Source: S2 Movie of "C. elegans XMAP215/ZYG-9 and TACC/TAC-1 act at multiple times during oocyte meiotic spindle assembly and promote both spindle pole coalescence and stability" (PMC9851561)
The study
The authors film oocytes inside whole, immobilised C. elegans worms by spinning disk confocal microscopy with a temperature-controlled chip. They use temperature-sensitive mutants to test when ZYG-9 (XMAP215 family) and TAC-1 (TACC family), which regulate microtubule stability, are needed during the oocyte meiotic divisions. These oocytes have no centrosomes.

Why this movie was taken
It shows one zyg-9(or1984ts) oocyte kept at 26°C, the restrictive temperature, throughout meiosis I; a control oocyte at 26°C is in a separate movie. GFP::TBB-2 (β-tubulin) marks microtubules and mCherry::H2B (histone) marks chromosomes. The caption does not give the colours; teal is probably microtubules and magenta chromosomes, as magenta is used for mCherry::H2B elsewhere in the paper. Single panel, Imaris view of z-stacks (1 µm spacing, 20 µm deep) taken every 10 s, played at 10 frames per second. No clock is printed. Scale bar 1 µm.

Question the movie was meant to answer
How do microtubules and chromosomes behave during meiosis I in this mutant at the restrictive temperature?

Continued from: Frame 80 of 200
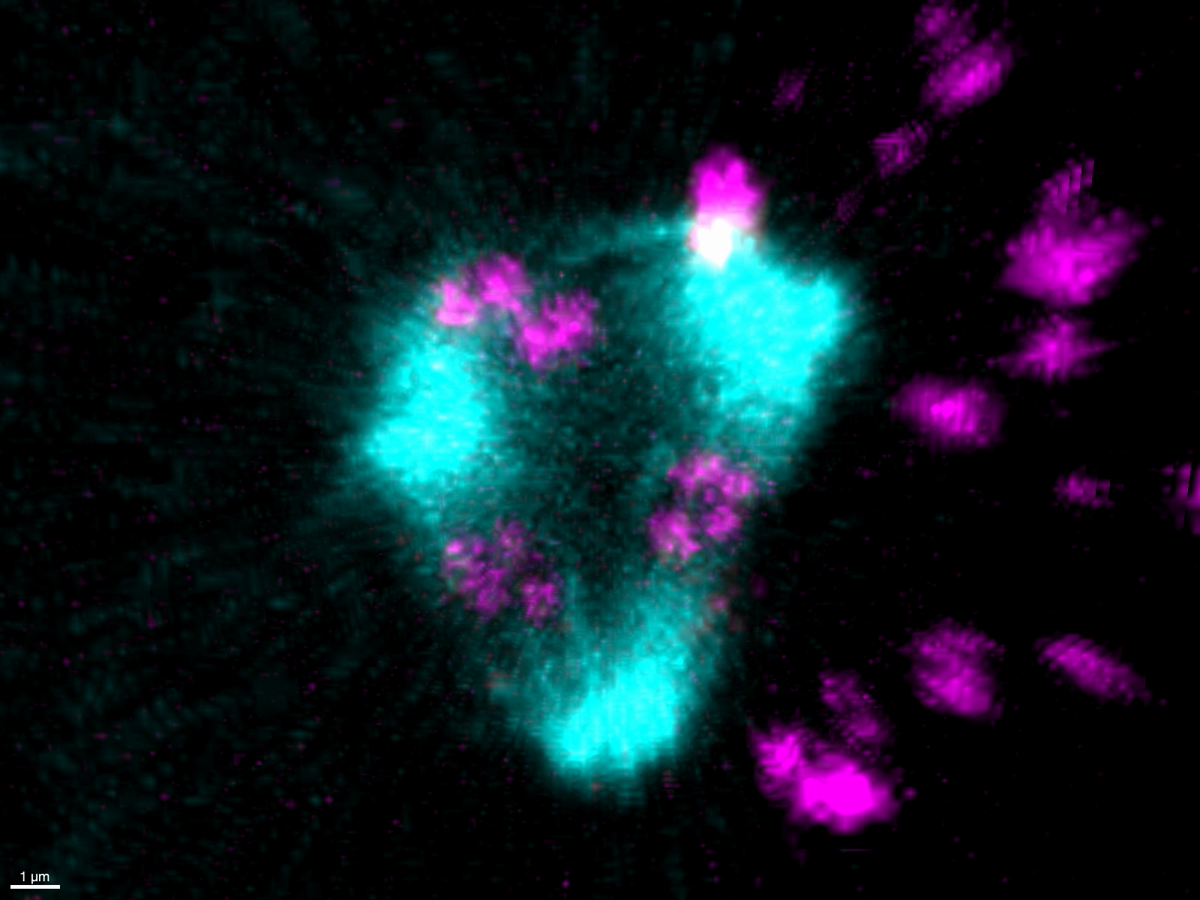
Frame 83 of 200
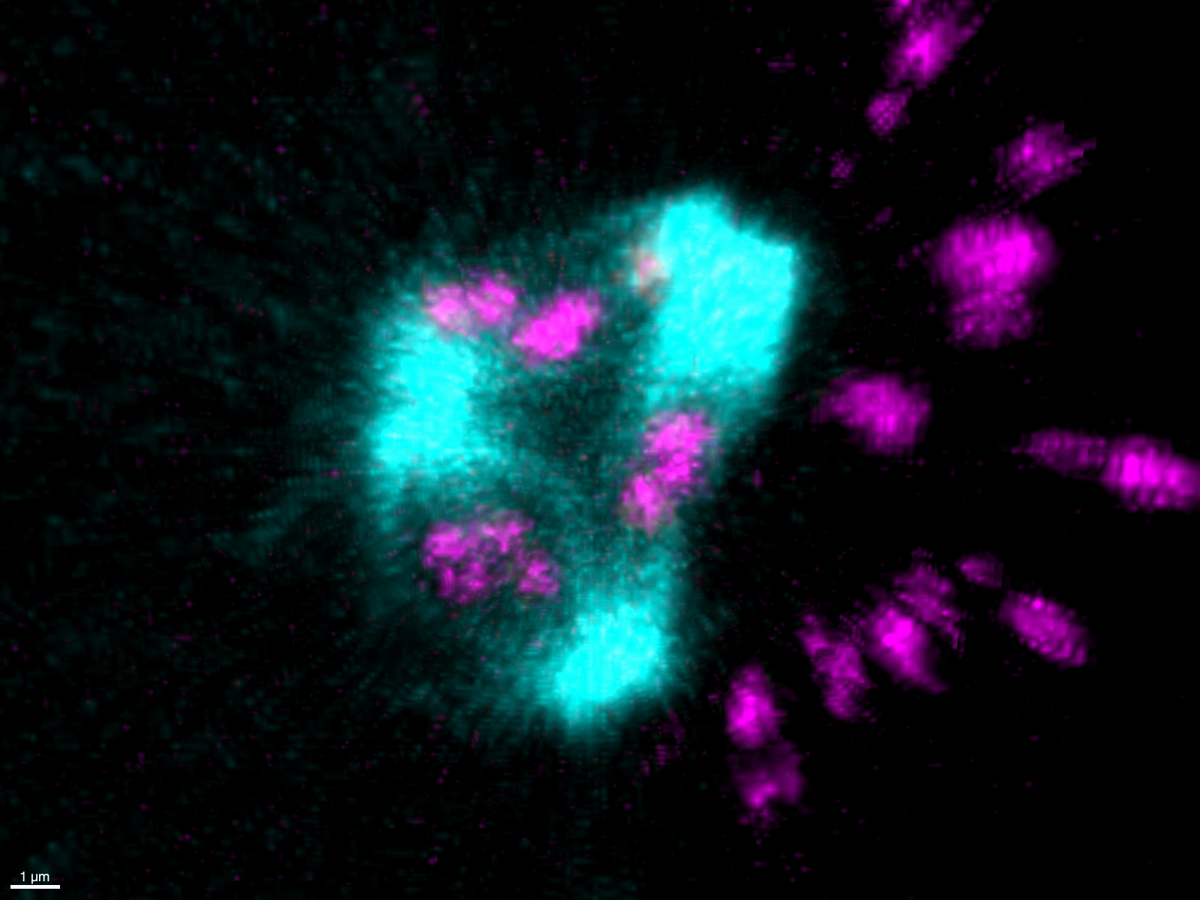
The oocyte is drawing its three-poled spindle in on itself, a modest contraction with no pole merging. Over 30 seconds all three pole-to-pole distances fall by roughly 0.5–1 µm, to about 6.5 µm on two sides and 8 µm on the third, with much of the shortening in the first 10 seconds. Because every side shortens, tilt alone is a less likely explanation. This could continue the shortening that precedes anaphase in wild-type spindles, here acting on three poles, though so short a change could still be a fluctuation. One pole also broadens and brightens, so its compactness remains changeable.

The three bivalent groups hold their places, and the lobes of one group close up into a denser, elongated mass. That weakens my suggestion that homologs were beginning to loosen; changing tension or rotation fits better.

The H2B mass over one pole largely vanishes within the last 10 seconds while that pole stays intact, supporting a passing sperm nucleus.

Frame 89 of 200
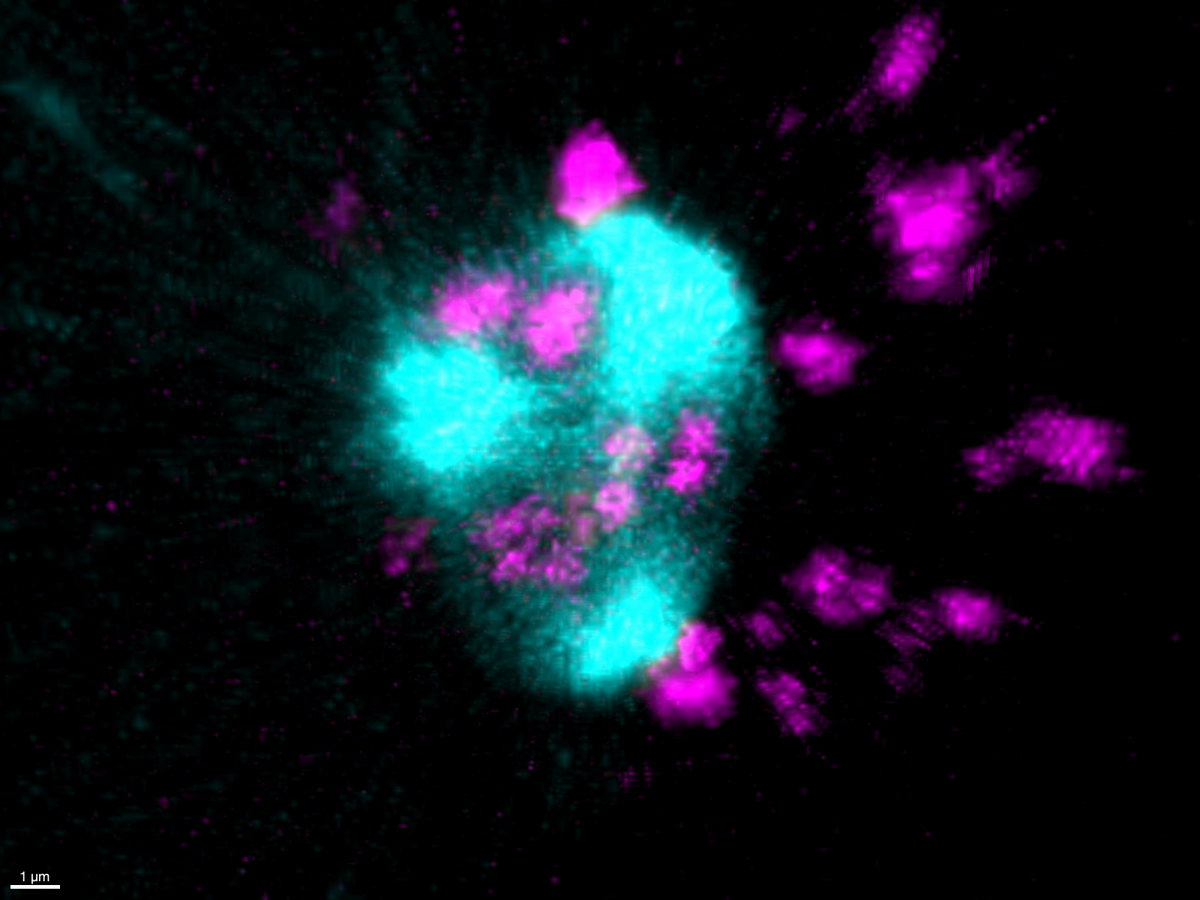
The oocyte keeps contracting its three-poled spindle, most strongly between the two poles flanking one bivalent group. Over 60 seconds that gap falls from about 6.5 to 5 µm, while the longest side shortens from roughly 8 to 7 µm and the third barely changes. The contraction now seems more than a fluctuation and is probably the shortening that precedes anaphase in wild type, though tilt may exaggerate the uneven part. Tubulin refills the once-empty centre, probably as bundles from the approaching poles overlap. The poles remain distinct, but a late merger is no longer as unlikely as I suggested when they were spreading.

One bivalent group opens into four H2B lobes within about 20–30 seconds, fitting two bivalents side by side, each with its homologs roughly along the axis between its two poles. Lobes within each pair stay about 1 µm apart, so this suggests orientation or rotation rather than homolog separation.

The outside H2B mass reappears intermittently at one pole, consistent with passing sperm nuclei.

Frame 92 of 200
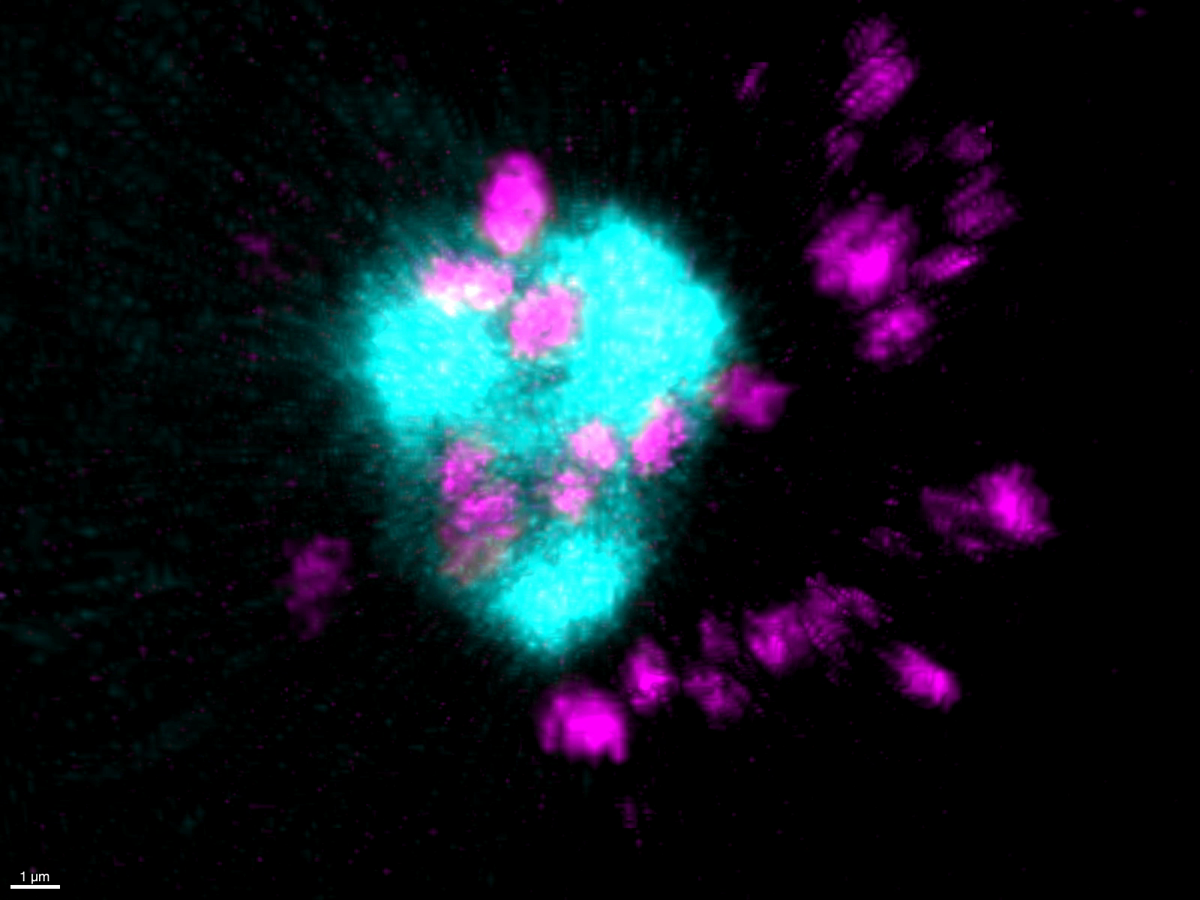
The oocyte is pulling its three-poled spindle together faster, with all three sides now shortening. Within 30 seconds the closest poles go from about 5 to just over 4 µm apart, the longest side from 7 to under 6 µm, and the third from 6 to about 5.5 µm. Shrinkage on every side makes tilt alone unlikely. The poles broaden and tubulin fills the space between the two nearest, so antiparallel bundles there are probably sliding inward or losing length. This fits wild-type pre-anaphase shortening, still without a merger.

The bivalents feel this unevenly. Between the nearest poles, two H2B masses stay about 1.7 µm apart, yet each now abuts its own pole, because the poles came to them. The group on the side opposite the four-lobed one draws out over about 2.5 µm along its pole-to-pole axis. This may be reorientation or the first loosening of homologs; one frame cannot decide. The four-lobed group keeps its spacing, so anaphase is not yet evident.

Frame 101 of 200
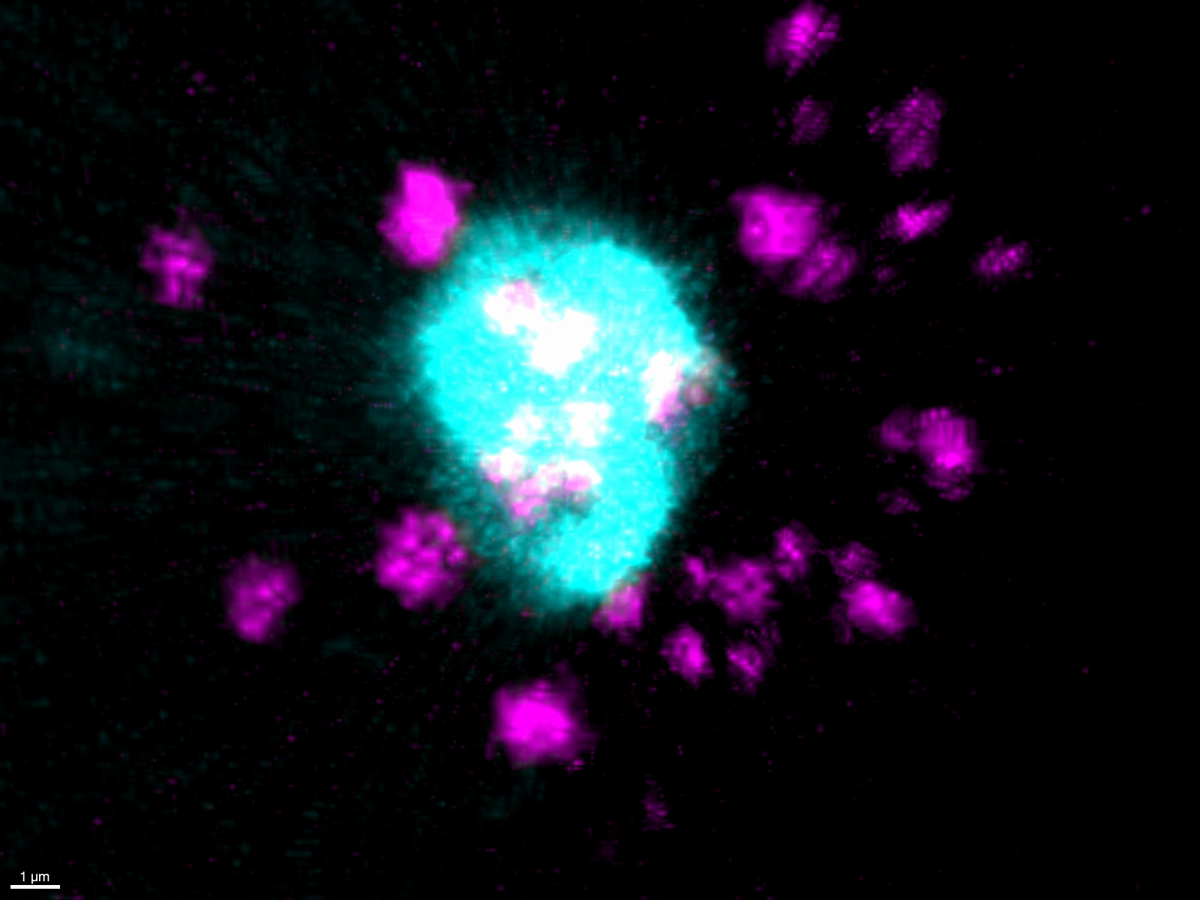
The oocyte contracts its spindle so strongly that the two nearest poles run together, leaving a broad tubulin mass facing the still-distinct third pole. Most of this fusion takes about 30 seconds; over the full 90 seconds the spindle shrinks from roughly 9 to 8 µm long, and the third pole closes in to about 4 µm from the middle of the mass. This extends the pre-anaphase-like shortening, probably through inward sliding or loss of microtubule length. Tubulin signal is saturated, so two foci could persist within the mass.

It is not yet a normal bipolar spindle: the bivalents that lay between the two poles are now embedded in the merged mass rather than lined up between two poles. The formerly drawn-out group is compact again, and an H2B mass passes beside it, so its stretching was probably overlap with a sperm nucleus. Its lobes now lie in two rows about 1 µm apart facing the merged mass and the third pole, consistent with homologs orienting, but there is no clear anaphase.

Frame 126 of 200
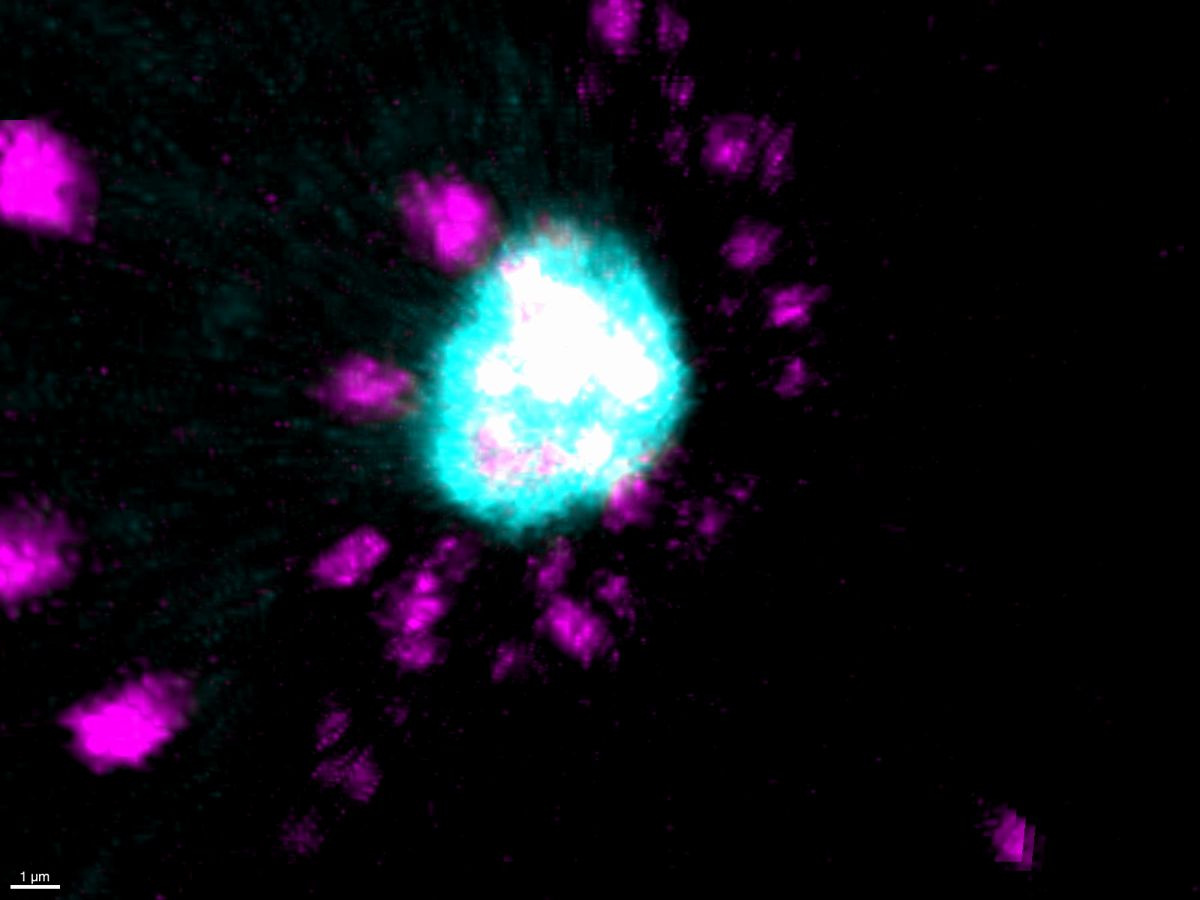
The oocyte compacts what was a three-poled spindle into a single microtubule mass. The notch setting off the third pole closes within about 40 seconds. Over the full 250 seconds the spindle shortens more slowly, from about 8 to just over 6 µm, and loses most of its pole-to-pole shape. Such shortening is not in itself a defect: a control oocyte at the same temperature also shortens its bipolar spindle, from about 10 to 6 µm, and ends just as compact before anaphase. The normal shortening step therefore seems to have run here on a spindle with the wrong shape, probably through microtubules sliding inward or losing length. Saturated tubulin could still hide separate poles.

The shrinking spindle crowds the bivalents together. The groups on the merged-pole side close up into one large H2B mass, while the two-rowed group is split: its inner row joins that mass and its outer row stays near the former third pole. The rows move only from about 1.2 to 1.5 µm apart, with tubulin between them. This could be the start of homolog separation, but the sets look very unequal and rotation or overlap could contribute, so I would not yet call it anaphase.

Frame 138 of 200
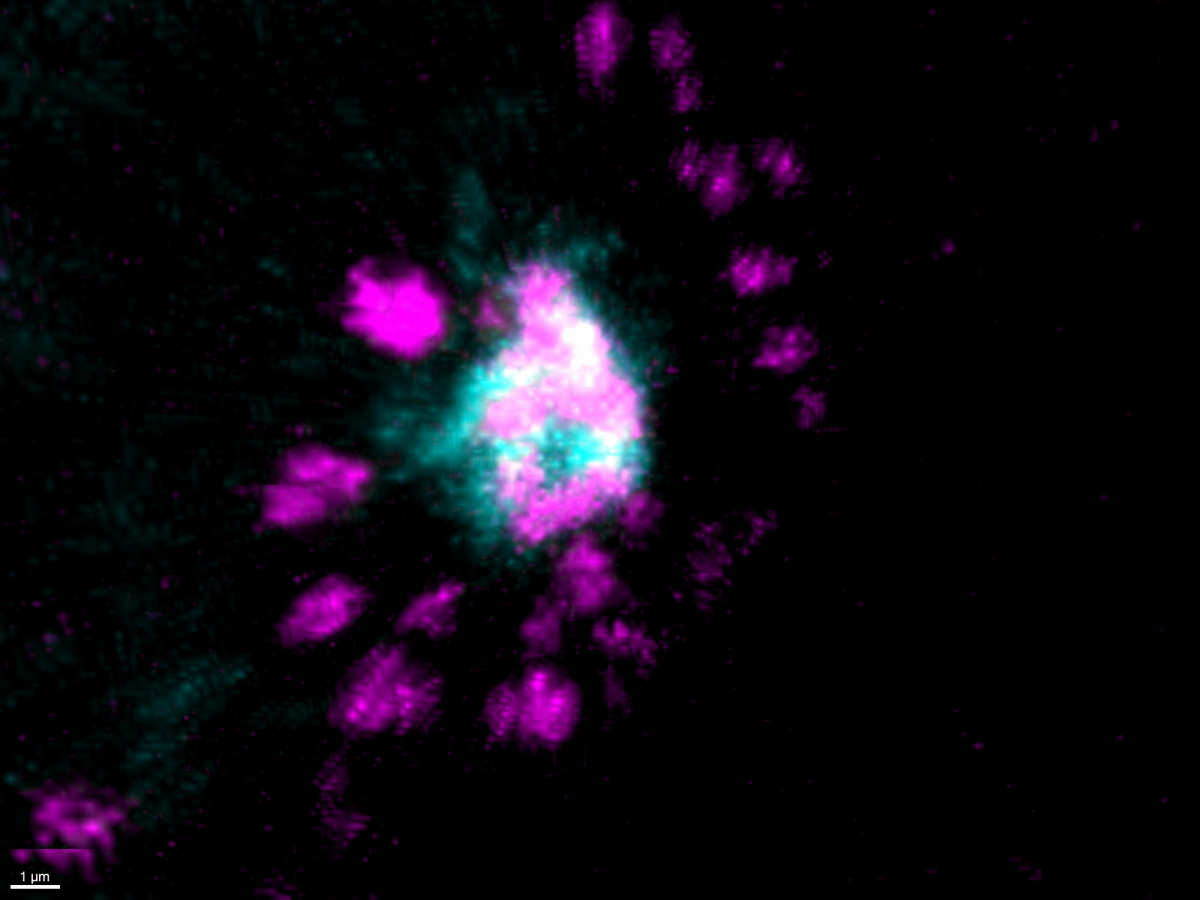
The oocyte is dismantling much of its compacted spindle as its chromosomes start to part. Tubulin falls from saturation to a thin, patchy signal, mostly within the first 60 seconds. H2B stays bright, so loss of polymer is more likely than bleaching or a shift in depth. No separate poles emerge as the glare lifts, so the three foci have probably lost their identity, unless overlap in depth hides them. Wild-type spindles also lose polar microtubules at anaphase and keep those between the chromosomes; a control oocyte at this temperature shrinks its spindle similarly but keeps a bright, compact block of tubulin between its two sets. Here tubulin persists between the two chromatin regions only dimly, and some fans out along one flank, so any anaphase array is weak and disorganised.

The chromosomes now take up most of the remaining structure. The large mass and the outer row move modestly apart, from about 1.5 to 2 µm, yet H2B still joins them at the sides, making a ring around the tubulin. This strengthens the case for attempted homolog separation, perhaps pushed by the microtubules between them. The two sets remain unequal and connected, so clean segregation is not evident.

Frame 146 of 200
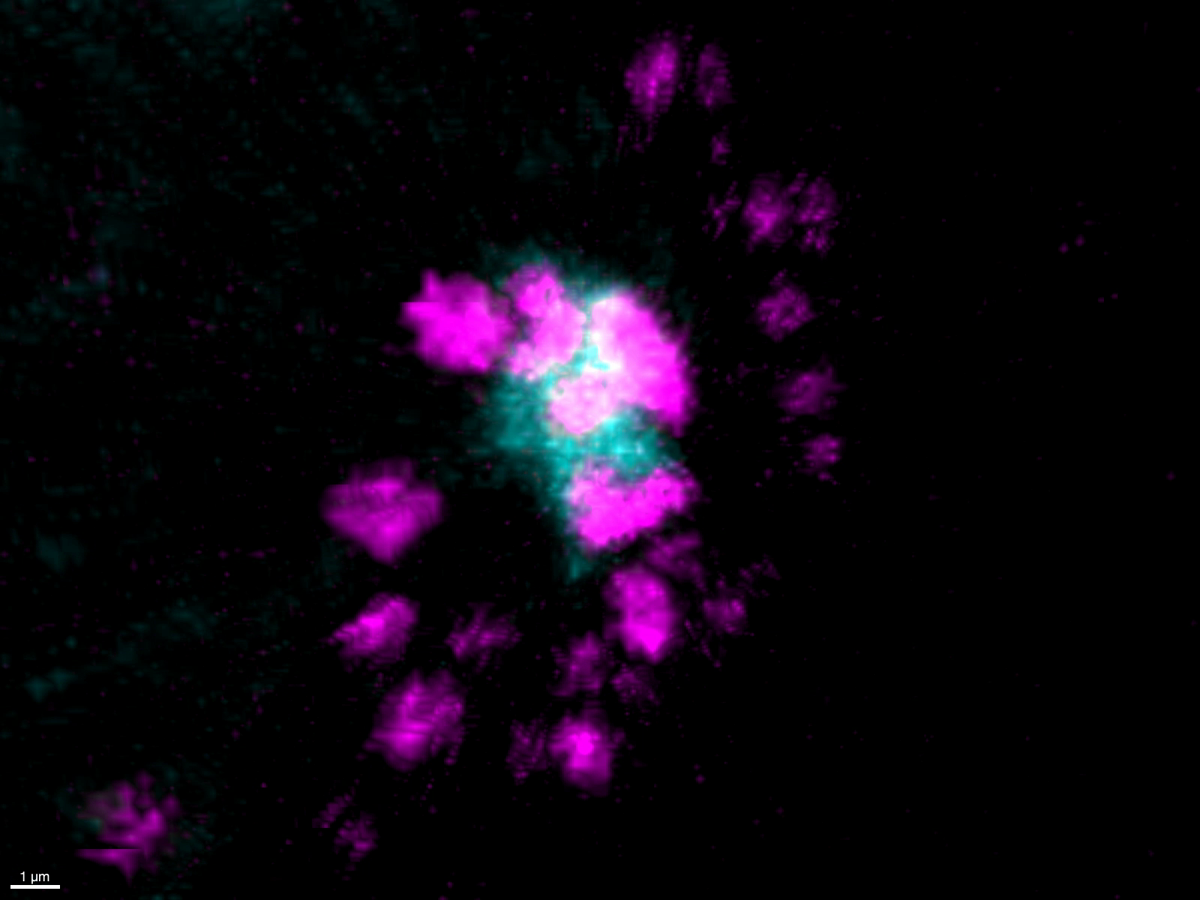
The oocyte now appears to be separating its chromosomes, but into more than two sets. Over 80 seconds the H2B links that closed the ring around the tubulin thin and then break, leaving the outer row free across a tubulin-filled gap. The row lies only slightly farther from the nearest chromatin, about 2.3 µm, so the main change is lost connection, consistent with homologs being released by cohesin cleavage.

The large mass then opens along a tubulin-lined cleft that first shows midway, and mostly in the last 10 seconds resolves into a large arc, a side lobe and a central lobe. Rotation may exaggerate that final step. Microtubules lie in every gap and could be pushing the sets apart, as in wild-type anaphase, but in several directions. Three-way organisation may therefore have outlived the compaction. Oocytes depleted of ZYG-9 in other work often split their chromosomes into three masses at anaphase (PMC7328010).

The round H2B mass now touching the side lobe came from outside and is probably a sperm nucleus.

